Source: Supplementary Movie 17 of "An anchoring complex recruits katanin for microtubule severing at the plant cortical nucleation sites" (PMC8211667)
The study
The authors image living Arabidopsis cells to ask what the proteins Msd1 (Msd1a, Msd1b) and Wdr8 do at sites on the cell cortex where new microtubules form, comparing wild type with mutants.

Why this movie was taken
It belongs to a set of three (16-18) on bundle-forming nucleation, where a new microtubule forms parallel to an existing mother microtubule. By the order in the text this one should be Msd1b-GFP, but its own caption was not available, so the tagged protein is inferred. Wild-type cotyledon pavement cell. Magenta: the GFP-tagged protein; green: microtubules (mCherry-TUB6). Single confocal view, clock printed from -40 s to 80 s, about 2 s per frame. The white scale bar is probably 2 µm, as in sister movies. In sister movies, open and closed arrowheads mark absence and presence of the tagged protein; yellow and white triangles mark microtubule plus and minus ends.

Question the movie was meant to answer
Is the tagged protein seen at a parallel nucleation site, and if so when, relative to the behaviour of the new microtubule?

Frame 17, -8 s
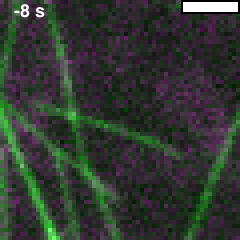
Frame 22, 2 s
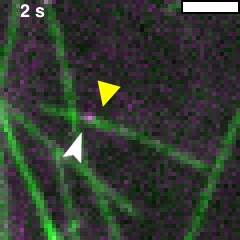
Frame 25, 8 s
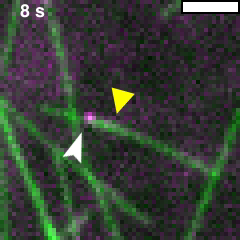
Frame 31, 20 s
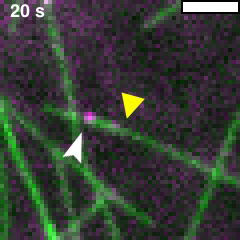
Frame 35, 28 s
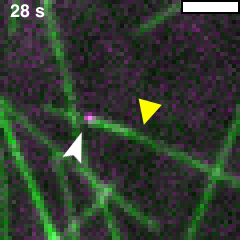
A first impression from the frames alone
The mother's trailing end retreats in jumps: two fast losses of about 1 µm separated by a pause of about 50 s, with no Msd1b focus at the paused end. Seen in the frames: the trailing part of the mother leaves the bright bundle between about -14 and -8 s, losing roughly 1 µm. Its end then stays almost in place from about -4 s to 44 s. A second stretch of about 1 µm disappears between 46 and 50 s, and the end then stays at or near the steep crossing until 80 s. No persistent Msd1b focus marks either resting place; the small spot at the crossing at 40-42 s is lost before the second loss. Established knowledge: released plant minus ends usually lose subunits slowly, while fresh plus ends made by severing shrink quickly. Inference: either repeated cutting removes trailing pieces, or the minus end alternates between a protected state (perhaps SPIRAL2) and fast loss. The notes treat these losses separately; the repeat suggests one mechanism and shows that an end can be held for about 50 s without a visible Msd1b focus.

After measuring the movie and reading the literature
Two filament losses, two ordinary causes
A plant microtubule lost its tail in two quick steps: the first ran inward from the tail end and then stopped, while the second began where another filament crosses it and looks like an ordinary cut, and the source paper plots both kinds of event.

What could not be tested comes first: katanin, SPIRAL2 and end polarity are unlabelled in this movie, so the causes below are inferred. Everything rests on one microtubule with one loss of each kind.

The mother does lose its trailing part in two quick steps, but the steps have opposite geometry. The first starts at the bundle side at about -12 s and runs inward, at 9.6 µm/min (95% 7.9-14.7). It slows after -8 s, and the end then holds at about 1.4-1.5 µm from 2 to 44 s. This is what a released minus end would do if it shortened fast and then paused.

The second loss starts beside the crossing. At 46-48 s that side dims while the free end moves outward by 0.2-0.35 µm into empty space. The crossing-first order held in 400 of 400 noise resamples, though it is finer than the frame interval. By 50 s the piece is gone, and the mother beyond the crossing remains. A cut at the crossing explains this best. Steady neighbours exclude a general focus step.

In the other movies, loss running from a crossing was measured in 2 of 2 crossover movies, 27 and 28, and looks the same by eye in Movie 29. The plus-side speeds there scatter widely. A fast minus end was seen in 0 of 2: those retreat at 1.3 and 0.8 µm/min. That counts against pure shortening in the first loss, and a tip leaving focus may contribute, since its edge was broad.

The source paper covers both kinds. It reports crossover cutting with rapid plus-end loss (Fig. 6). In Fig. 3a and c its own guide lines draw released minus ends with a fast phase and then a slow or held one; by eye, Fig. 3a shows about 0.5 µm in 3-4 s. The second loss of this very microtubule is plotted without comment in Supplementary Fig. 5b.

No Msd1b focus marks the held end. A weak signal at the crossing peaks at 40-42 s, but the spot reached 80-90 at -20 to -18 s without a cut, so I do not use it.

The first reader's observation is right, but the inference that the repeat suggests one mechanism is not (about 8%). Its two suggested mechanisms each plausibly fit one of the losses. What is left as new is only that both happened in turn to one microtubule, so I score it low. The primary SPIRAL2 papers could not be opened.

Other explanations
1) Repeated cutting, both losses alike (about 10%). For: similar lengths. Against: first loss runs inward from the trailing end, no freed piece seen. A first cut at or beyond the field edge cannot be tested.
2) Minus end alternating between hold and fast loss, for both losses (about 8%). For: Fig. 3c shows such behaviour in a wdr8 cell. Against: in the second loss the free end moved outward while the crossing side dimmed first.
3) Freed tip leaves focus, as a contributor to the first loss (about 30%). For: broad edge (fit width 0.63, 0.40, then about 0.2 µm); speed above the 2 of 2 measured minus ends. Against: never returns in 90 s, no displaced filament found, neighbours steady. No z-stack, so not excluded.
4) Second loss is the piece lifting out of focus without a cut (about 7%). For: it shifts before vanishing. Against: dimming starts at the crossing and the far side stays; but a freed piece could also lift after the cut.
5) General focus, bleaching or splice step: under 3%.
6) Confusion with the lower shrinking microtubule: under 5%, separate path.

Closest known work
Nearest: PMC8211667, the source paper (opened, checks, figures 27, 40-42). Same: crossing cut with fast loss on one side (Fig. 6) and fast-then-held released minus ends (Fig. 3a, c). Differs: here katanin is unlabelled, the piece is only about 1 µm, both happen to one microtubule, and the new minus end shows no measurable loss for about 30 s.
PMC10980340 (opened): minus ends predominantly pause or depolymerize; SPR2 slows them. Same: held end. Differs: commentary, no fast episode in the passages read.
PMC10756542 (opened): background that SPR2 limits minus ends after katanin severing; structural paper.
PMC5839793, PMC5860991 (SPR2 primary papers): not readable, so untested.
Left as new: only this particular sequence on one microtubule.

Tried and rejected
Focus, gain, drift, duplicates. Sideways movement of the tip in the first loss. Both losses running from the trailing end. Msd1b at the held end: none. Msd1b at the crossing as a precursor of the cut: high at 40-42 s but the same spot also rose to 80-90 and 82 without a cut, so rejected as evidence. Fast minus-end loss as something unreported: weakened by Fig. 3a, c. Against my reading: minus ends in Movies 27, 28 are 1.3 and 0.8 µm/min, far slower than the first loss; plus-side speeds there scatter widely (48 and 10.5 µm/min) with some positions out of order and the last minus-side point of Movie 28 inconsistent; I did not measure direction in Movie 29. Literature searches gave no direct match for fast plant minus-end bursts.

